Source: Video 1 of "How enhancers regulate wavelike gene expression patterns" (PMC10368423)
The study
The authors look for enhancers of genes that pattern the anterior-posterior axis of the early Tribolium embryo, and build an MS2-MCP reporter system to follow enhancer activity in fixed and live embryos.

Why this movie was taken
It tests the live-imaging system with hbA, an already known enhancer of the gap gene hunchback. The embryo is the progeny of aTub>MCP-mEmerald females and hbA>MS2-yellow males, filmed at the blastoderm stage. There is one greyscale panel, posterior to the right. MCP-mEmerald is expressed ubiquitously and carries a nuclear localization signal, so nuclei show weak, diffuse fluorescence. When the reporter is transcribed, its MS2 RNA loops recruit MCP-mEmerald, so a transcription site appears as a bright punctum. Each frame is a maximum projection of a confocal stack. The methods give 63x magnification, 41 planes every 3 min, for about 6 h at 21 °C, after a 3 h egg collection and 11 h at 24 °C. How much of that recording this file covers is not stated. No clock or scale bar is visible in the first and last frames.

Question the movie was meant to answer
Can transcription driven by hbA be detected in a live embryo, and if so, where and when?

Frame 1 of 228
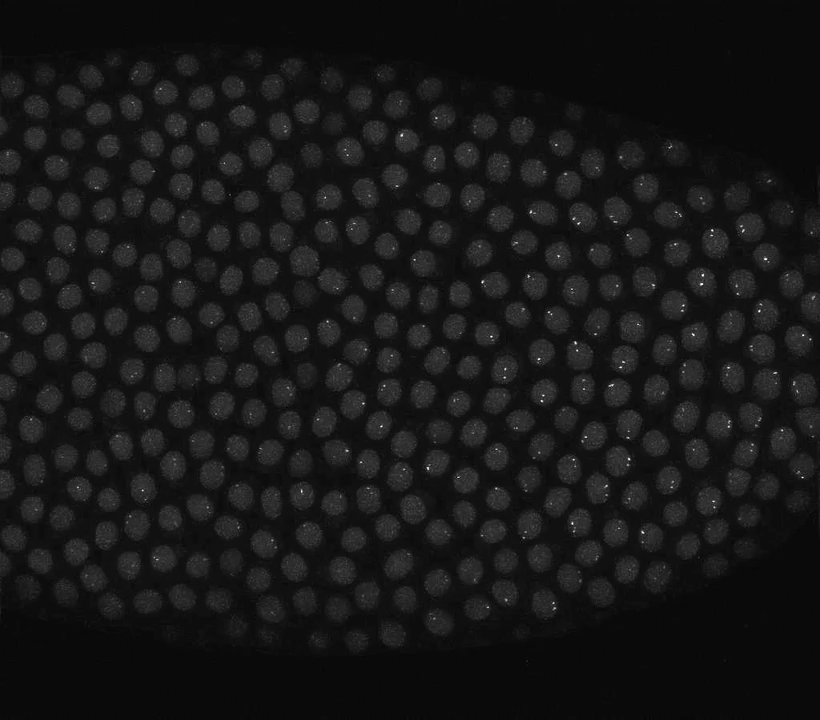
The Tribolium blastoderm patterns its anterior-posterior axis while its nuclei lie in a single layer at the egg surface; in early stages these share a common cytoplasm, so transcription factors can spread between neighbours. Hunchback is a gap gene in this network. From other work, Tribolium gap genes are expressed in sequential waves that move from posterior to anterior [PMC6329609], and zygotic hunchback itself starts in the serosa and the posterior, then clears from the posterior [PMC12869515]. Here the hbA enhancer drives a paternally inherited reporter whose nascent RNA loops gather MCP-mEmerald at the gene, so the embryo reports ongoing transcription rather than accumulated mRNA. The test is whether hbA activity is detectable live, and where and when.

The nuclei are in interphase, retaining MCP-mEmerald, with fairly even spacing and no obvious split into serosa and germ rudiment. hbA already appears active: strong puncta mark roughly two thirds of posterior nuclei, while anterior nuclei carry mostly faint spots or none. Posterior neighbours differ in brightness, consistent with bursty transcription. Many nuclei have two puncta although only the father supplied the reporter. The pairs mostly point the same way, across the egg's long axis, and the nuclei are stretched along that direction too, so movement during the stack probably doubled single loci; replicated sister chromatids could account for a few. The faint anterior spots may be weak transcription or MCP-mEmerald clusters, which one frame cannot distinguish.

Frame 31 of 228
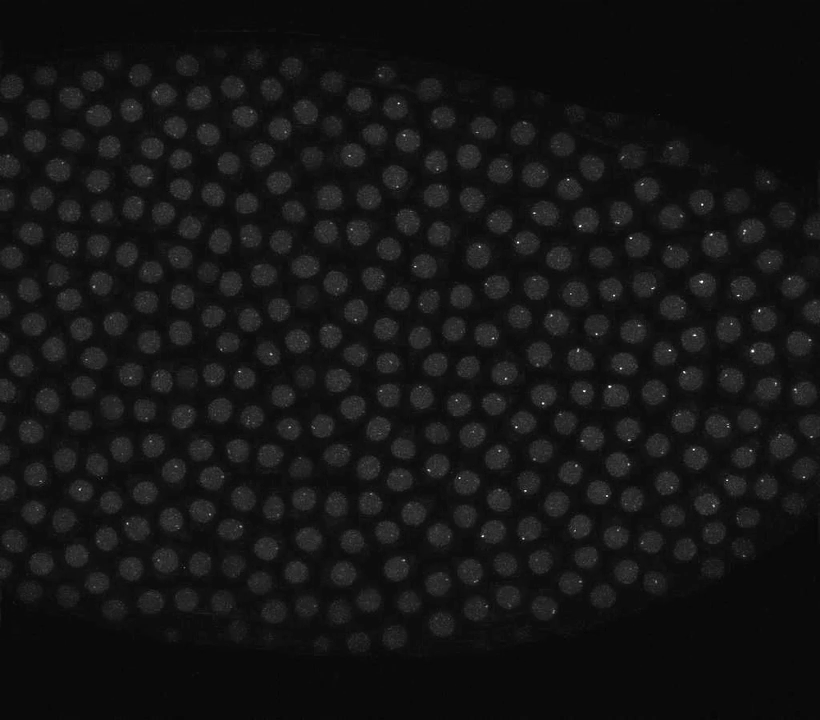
The posterior nuclei keep transcribing the hbA reporter through one uninterrupted interphase. They hold their positions relative to neighbours, and no mitosis is visible that would clear and restart the puncta. hbA activity stays strongest toward the posterior, where about seven in ten nuclei carry a strong punctum, so position still sets which nuclei respond well. The domain's anterior margin thins a little, as more mid-embryo nuclei lose a strong punctum than gain one, but the numbers are small.

Individual nuclei vary within that domain: one near the posterior keeps a bright punctum almost throughout, while a close neighbour that started bright is now faint. This supports intermittent, unsynchronised promoter firing, probably set by how often each locus starts a burst.

The doublets of the first stack do not last. By the next time point the nuclei are round again and nearly every active one has a single compact spot, as expected if movement had doubled one paternal locus and if sister copies usually lie too close to separate. A nucleus's punctum therefore mostly reports one reporter locus. Anterior nuclei still show mainly faint spots, leaving weak transcription there unresolved.

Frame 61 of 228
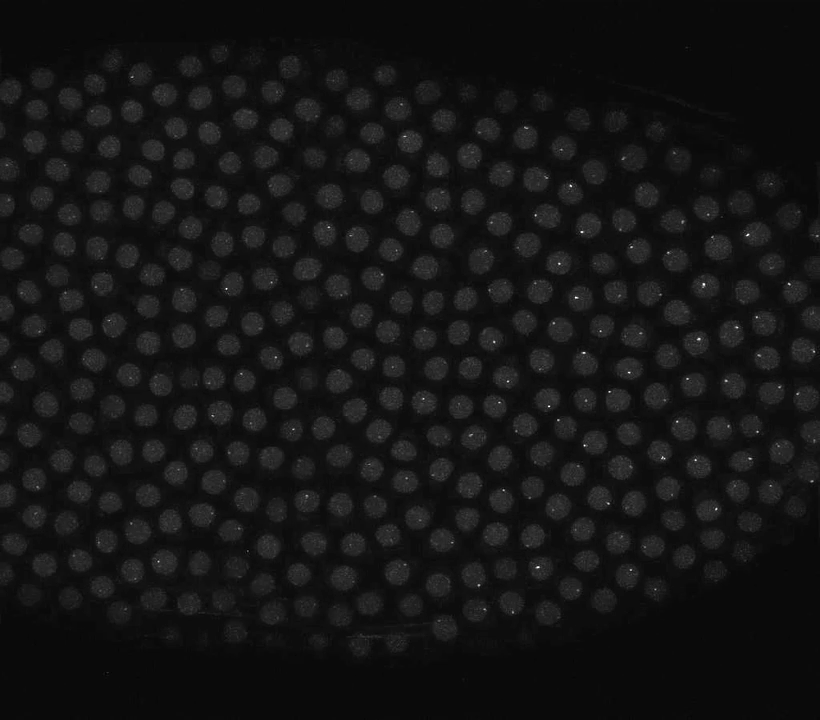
The posterior nuclei go on transcribing the hbA reporter within the same interphase. The domain does not spread, and its anterior margin stays thin, with only about one mid-embryo nucleus in ten carrying a strong punctum. Nuclei remain rounded and keep their neighbours, so the changing puncta reflect individual loci rather than division or cell rearrangement.

Activity turns over slowly in some nuclei. One near the posterior keeps a bright punctum throughout, another toward the domain's anterior side brightens and stays bright, while a third, strong at the start, fades. About a quarter of the nuclei in the posterior half stay strongly active at every time point here. This fits loci that remain active across several successive time points, with polymerases probably loading in long or closely spaced bursts under a fairly steady positional input.

Active nuclei keep a single compact bright spot, with bright separated pairs almost absent. This strengthens the view that the paired spots of the first stack came from movement, and gives no support for multiple insertions. A few nuclei farther anterior carry isolated distinct spots, perhaps sporadic transcription, but no coherent anterior domain or wave is visible yet.

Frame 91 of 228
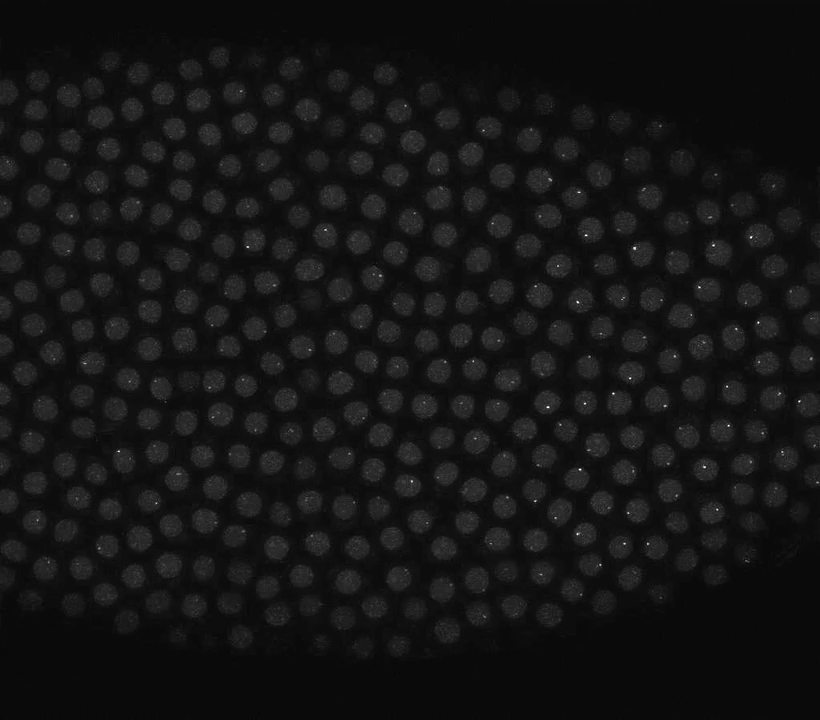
The posterior nuclei continue transcribing the hbA reporter within the same interphase, but different loci now carry the strongest signal. Nuclei stay rounded and keep their neighbours, so division or cell exchange cannot account for this turnover. Two posterior nuclei with very bright puncta weaken, one of them unevenly, to faint or split spots, while another on the domain's anterior side keeps a bright punctum and a nearby nucleus gains a stronger one.

The long-lived activity noted earlier is therefore not permanent. Probably fewer polymerases load as a burst ends, and finished RNAs release their MCP-mEmerald faster than new ones replace them; locus movement or focus could add to the flicker. Because neighbours brighten and fade independently, this looks like local promoter switching rather than posterior shutdown.

Isolated distinct puncta also occur in middle and anterior nuclei, but they change places and form no band. The domain still shows no clear anterior shift.

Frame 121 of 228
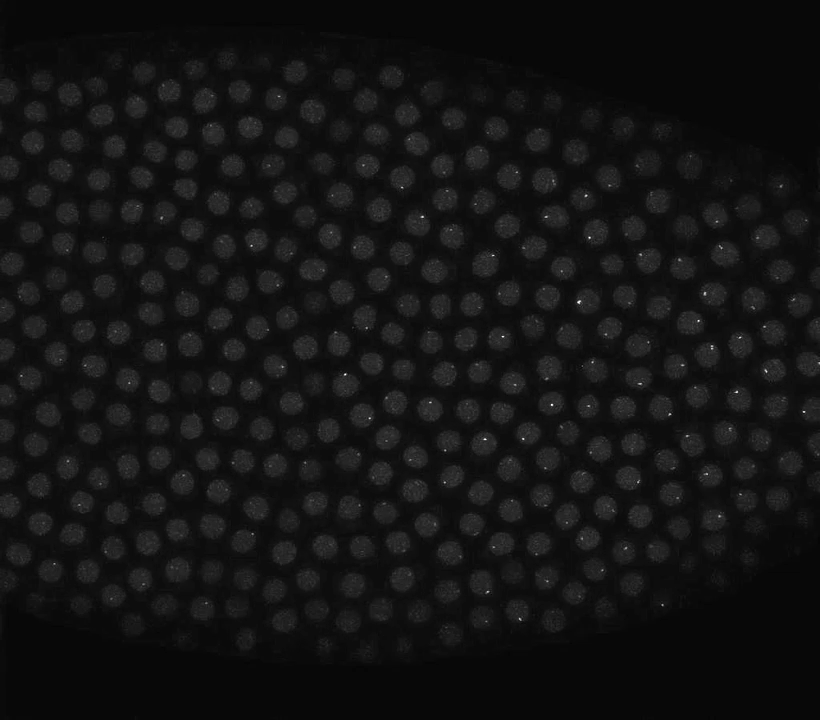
The hbA domain stays active posteriorly and may now be recruiting nuclei along its anterior side. Several mid-embryo nuclei that were weak or silent gain distinct puncta. One turns on early in the interval and stays on, sometimes as a double spot, and another just anterior to it brightens later, while a third, farther anterior, flashes and is lost. This is the first hint that the responding region is broadening forward. Probably the changing gap-factor input there makes bursts more frequent, although a chance cluster of bursts could look the same, so the gains need to persist.

Posterior nuclei still fire at the same time, so the domain is not leaving the posterior. Within it, some loci that were very bright fade, while one dims and then brightens again. A weak punctum therefore need not mean a permanently silenced gene. Nuclei remain in interphase and keep their neighbours, drifting only slightly together, so these gains reflect switching in resident nuclei rather than active nuclei moving forward.

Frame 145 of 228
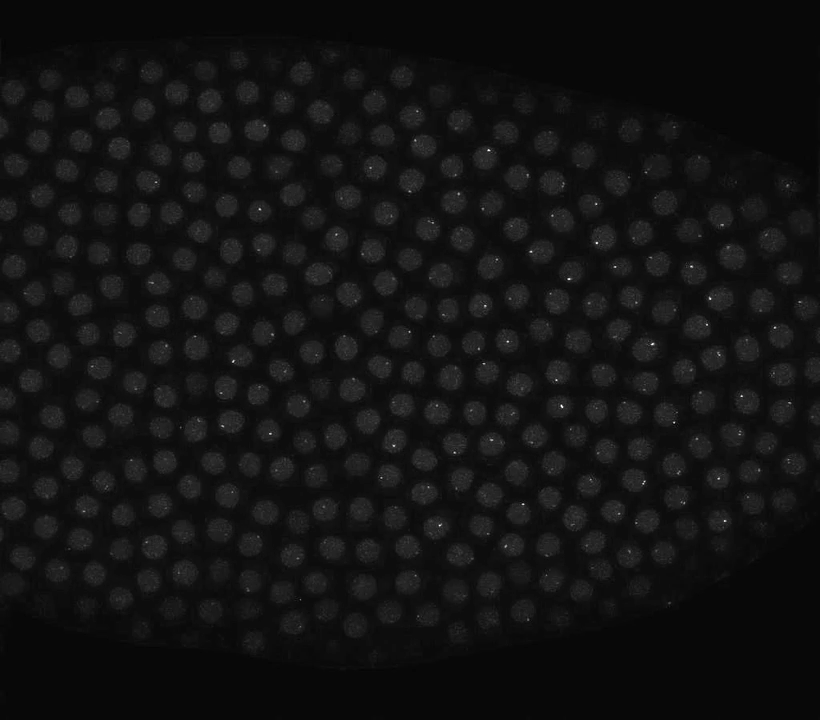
The hbA domain keeps firing posteriorly, and the suggested forward broadening gets only partial support. On its anterior side, mid-embryo nuclei still switch on. One gains a strong punctum early and keeps it, whereas a nearby nucleus brightens for several frames and then weakens, and another that was bright at the start fades. Still farther anterior, a few more scattered nuclei now carry distinct puncta, but they form no band. More frequent bursts in this region, perhaps as gap-factor inputs change, would explain this, though chance clustering still could.

Within the domain, a very bright locus falls to a faint spot, a neighbour fires throughout, and another dims, splits and becomes bright again. That recovery suggests the enhancer input outlasts a single burst, with each promoter probably reloading polymerase independently.

Nuclei stay in interphase and keep their neighbours. Together they drift slightly posteriorly, opposite to any forward spread, so anterior gains must come from resident nuclei switching on.

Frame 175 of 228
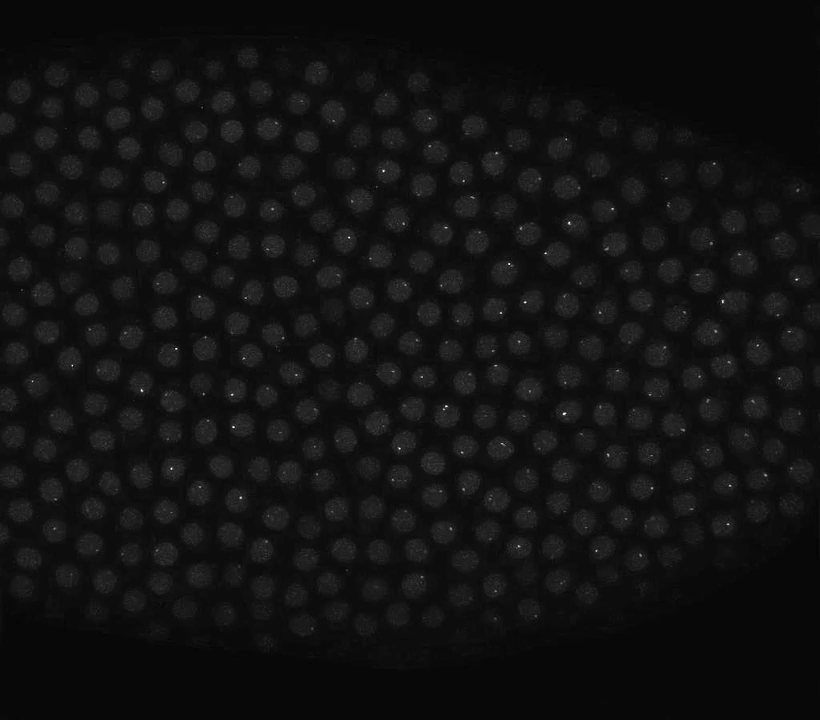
The hbA-responsive region is probably extending forward, with better support than before. Two nearby mid-embryo nuclei strengthen their puncta and hold them over several time points. Farther anterior, nuclei that were faint or silent now carry distinct spots, enough of them that chance clustering is a weaker explanation. They remain scattered among quiet neighbours, without a sharp front. Changing gap-factor inputs may be raising the chance that each locus starts a burst, so nuclei would join one by one.

Posterior loci keep firing, so activity is not yet clearing behind this spread. One bright locus there fades early and stays off, another dims and then becomes very bright, and a third switches on late, so bursts remain unsynchronised even where the input is strong.

Nuclei stay in interphase, drifting together about half a nuclear diameter posteriorly, so neither mitosis nor forward movement supplies the newly active anterior nuclei.

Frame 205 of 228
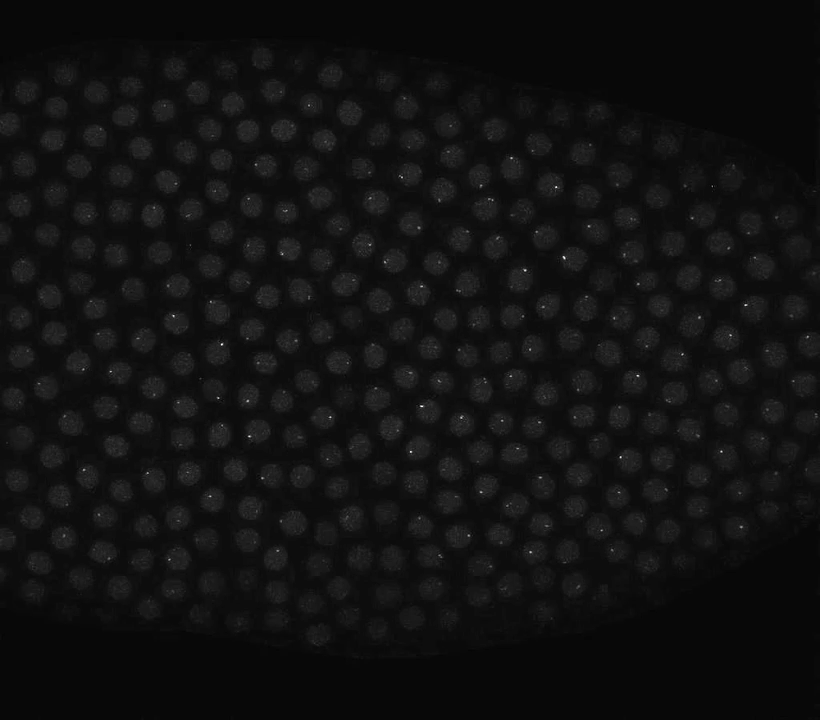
The hbA-responsive region holds its forward reach, while activity near the posterior begins to thin. Anterior and mid-embryo nuclei keep exchanging activity: several anterior loci that were bright have dimmed to faint spots, while one nucleus nearby gains a strong punctum and another keeps its own. Numbers in these regions rise only slightly, so the earlier extension persists without a sharp front. The enhancer is therefore probably permissive there, but each locus starts bursts too rarely for a continuous band.

Toward the posterior, one locus stays active at every time point and ends among the brightest, while a locus that was very bright fades almost completely. Probably both nuclei see similar input and differ in how long polymerase keeps loading. Taken together, though, only about half of the nuclei nearest the posterior now carry a strong punctum, against about seven in ten early on, with each compared to its own diffuse MCP-mEmerald. This may be the start of posterior decline, although those nuclei also dim, so focus could hide some puncta. The posterior has not cleared.

Interphase continues. Mid-embryo and posterior nuclei drift posteriorly by about two thirds of a nuclear diameter, and those at the anterior edge of view about half as far, while the egg outline stays put. The blastoderm is therefore sliding and stretching beneath its envelope, not simply carried along with a shifted egg. This is perhaps an early tissue movement.

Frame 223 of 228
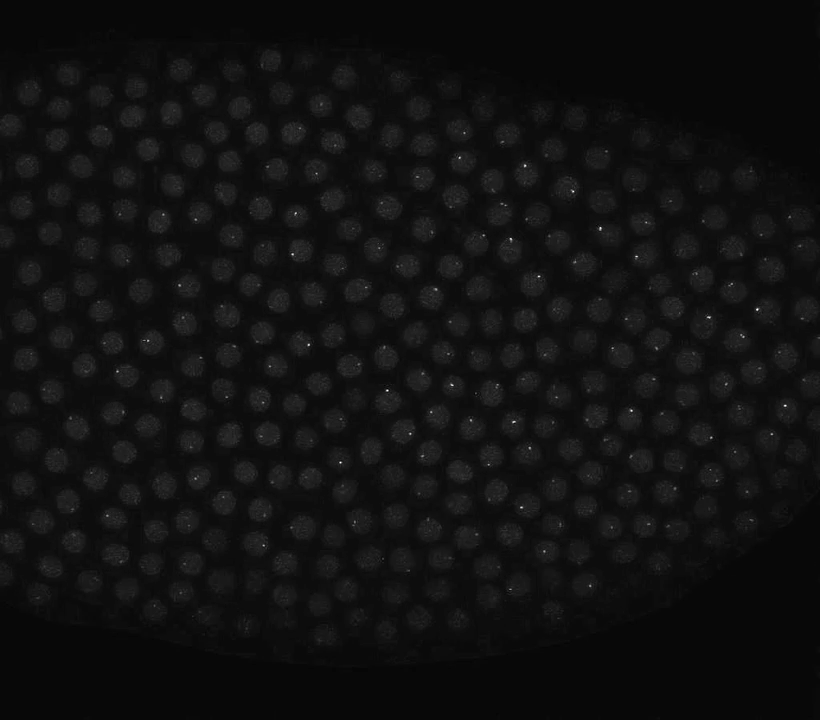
The hbA enhancer remains active across the mid-embryo and posterior, with turnover locus by locus and no clear new advance. In the mid-embryo, one nucleus gains a strong punctum early and keeps it, and two others brighten more slowly. Farther anterior, several loci fade while others nearby switch on. Such replacement fits independent bursts under a lasting permissive input better than a travelling front over this interval.

Posteriorly, a very bright locus dims gradually as a neighbour brightens and another stays on, so the domain has not cleared. It no longer dominates, however: about half of the nuclei nearest the posterior carry strong puncta, no more than in the region just anterior to them, and about a third do so in the mid-embryo. The embryo therefore answers the test: hbA transcription is detectable live, first strongest posteriorly, then spread more evenly as anterior and mid-embryo nuclei join and posterior ones fall back.

Nuclei remain in interphase. Mid-embryo and posterior nuclei drift posteriorly together by about half a nuclear diameter and those at the anterior edge of view by about half as much, so the stretching lies mainly in the anterior half. The egg outline does not move with them. A roll could add sideways drift, but would not by itself stretch the anterior. This could be an early step in separating serosa from germ rudiment, but no clear difference between nuclei marks that boundary.

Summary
Each blastoderm nucleus probably reads local gap-factor input through hbA, and its reporter locus gathers MCP-mEmerald while polymerases make MS2 RNA. Puncta therefore report current transcription and fade after loading falls and RNAs are released. The 228 frames hold 38 distinct time points, each repeated six times; at the stated 3 min interval they would span just under two hours, with frame 121 at about 60 min.

At frame 1, hbA is already active, with strong puncta in about seven in ten nuclei near the posterior. Through frame 91 this domain persists while loci brighten and fade out of step, and its mid-embryo margin thins from about 18% of nuclei to 7%. From frame 121, resident mid-embryo nuclei gain puncta, reaching about a third by frame 175, when distinct spots also extend farther anterior among quiet neighbours. From frame 205 to 223 this reach holds, while activity near the posterior falls to about half of nuclei without clearing.

Nuclei stay in interphase and mostly keep their neighbours throughout, so mitosis does not explain the changes. From about frame 91 they drift posteriorly with increasing speed, opposite to the spread. Probably, changing gap-factor inputs make bursts more frequent toward the middle.

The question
The movie answers detection clearly, and where and when in outline. Distinct nuclear puncta that persist and turn over show live hbA-driven transcription. No MCP-only embryo is shown, but in the paper's runB embryo, with the same MCP construct, distinct anterior spots are far rarer, so aggregates are an unlikely source of most of them here. Activity is strongest posteriorly at frames 1 to 91, broadens into the middle and farther anterior at frames 121 to 175, then is shared about evenly between the posterior and the region just anterior to it by frame 223. Onset was missed because the reporter was already on. In fixed embryos, hunchback starts in the serosa and posterior, then clears from the posterior [PMC12869515]. The forward broadening and partial posterior decline here fit the beginning of that change, although late dimming and focus may exaggerate the decline, and some far anterior spots could belong to the serosal domain. In the runB embryo the posterior does empty, so clearing would have been visible. One embryo, viewed on one side, cannot establish a travelling wave.

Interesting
1. Neighbouring loci fire independently. Strong episodes in the posterior half typically last about two time points (6 min at the stated interval), but some last eight or more, and some loci recover after fading. Position may set burst frequency while each promoter sets its own timing. I am confident about the turnover, less so about the mechanism. Tracking nuclei in three dimensions and fitting burst frequency, duration and loading rate by position would test it.

2. Nearly half of active nuclei in the domain show paired puncta in the first stack, but almost none at the next time point, so most of those pairs came from movement. A few nuclei later hold tight pairs, some over several time points, separated by about a sixth of a nuclear diameter. These are probably replicated sister loci briefly resolved; nothing here requires multiple insertions. DNA FISH with a replication label would test it.

3. Mid-embryo and posterior nuclei end a little over two nuclear diameters farther posterior, those at the anterior edge of view about half as far, while the egg outline stays put. The anterior part stretches by about 7% over the last third of the movie. I am fairly confident that the blastoderm moves relative to its envelope, less so about why. From other work, the serosa forms as an anterior cap that later spreads without dividing over the contracting embryo [PMC7645651], so this may be an early step in that movement; a slight roll could explain only the sideways part. Light-sheet tracking of the whole egg with a serosal marker would test it.

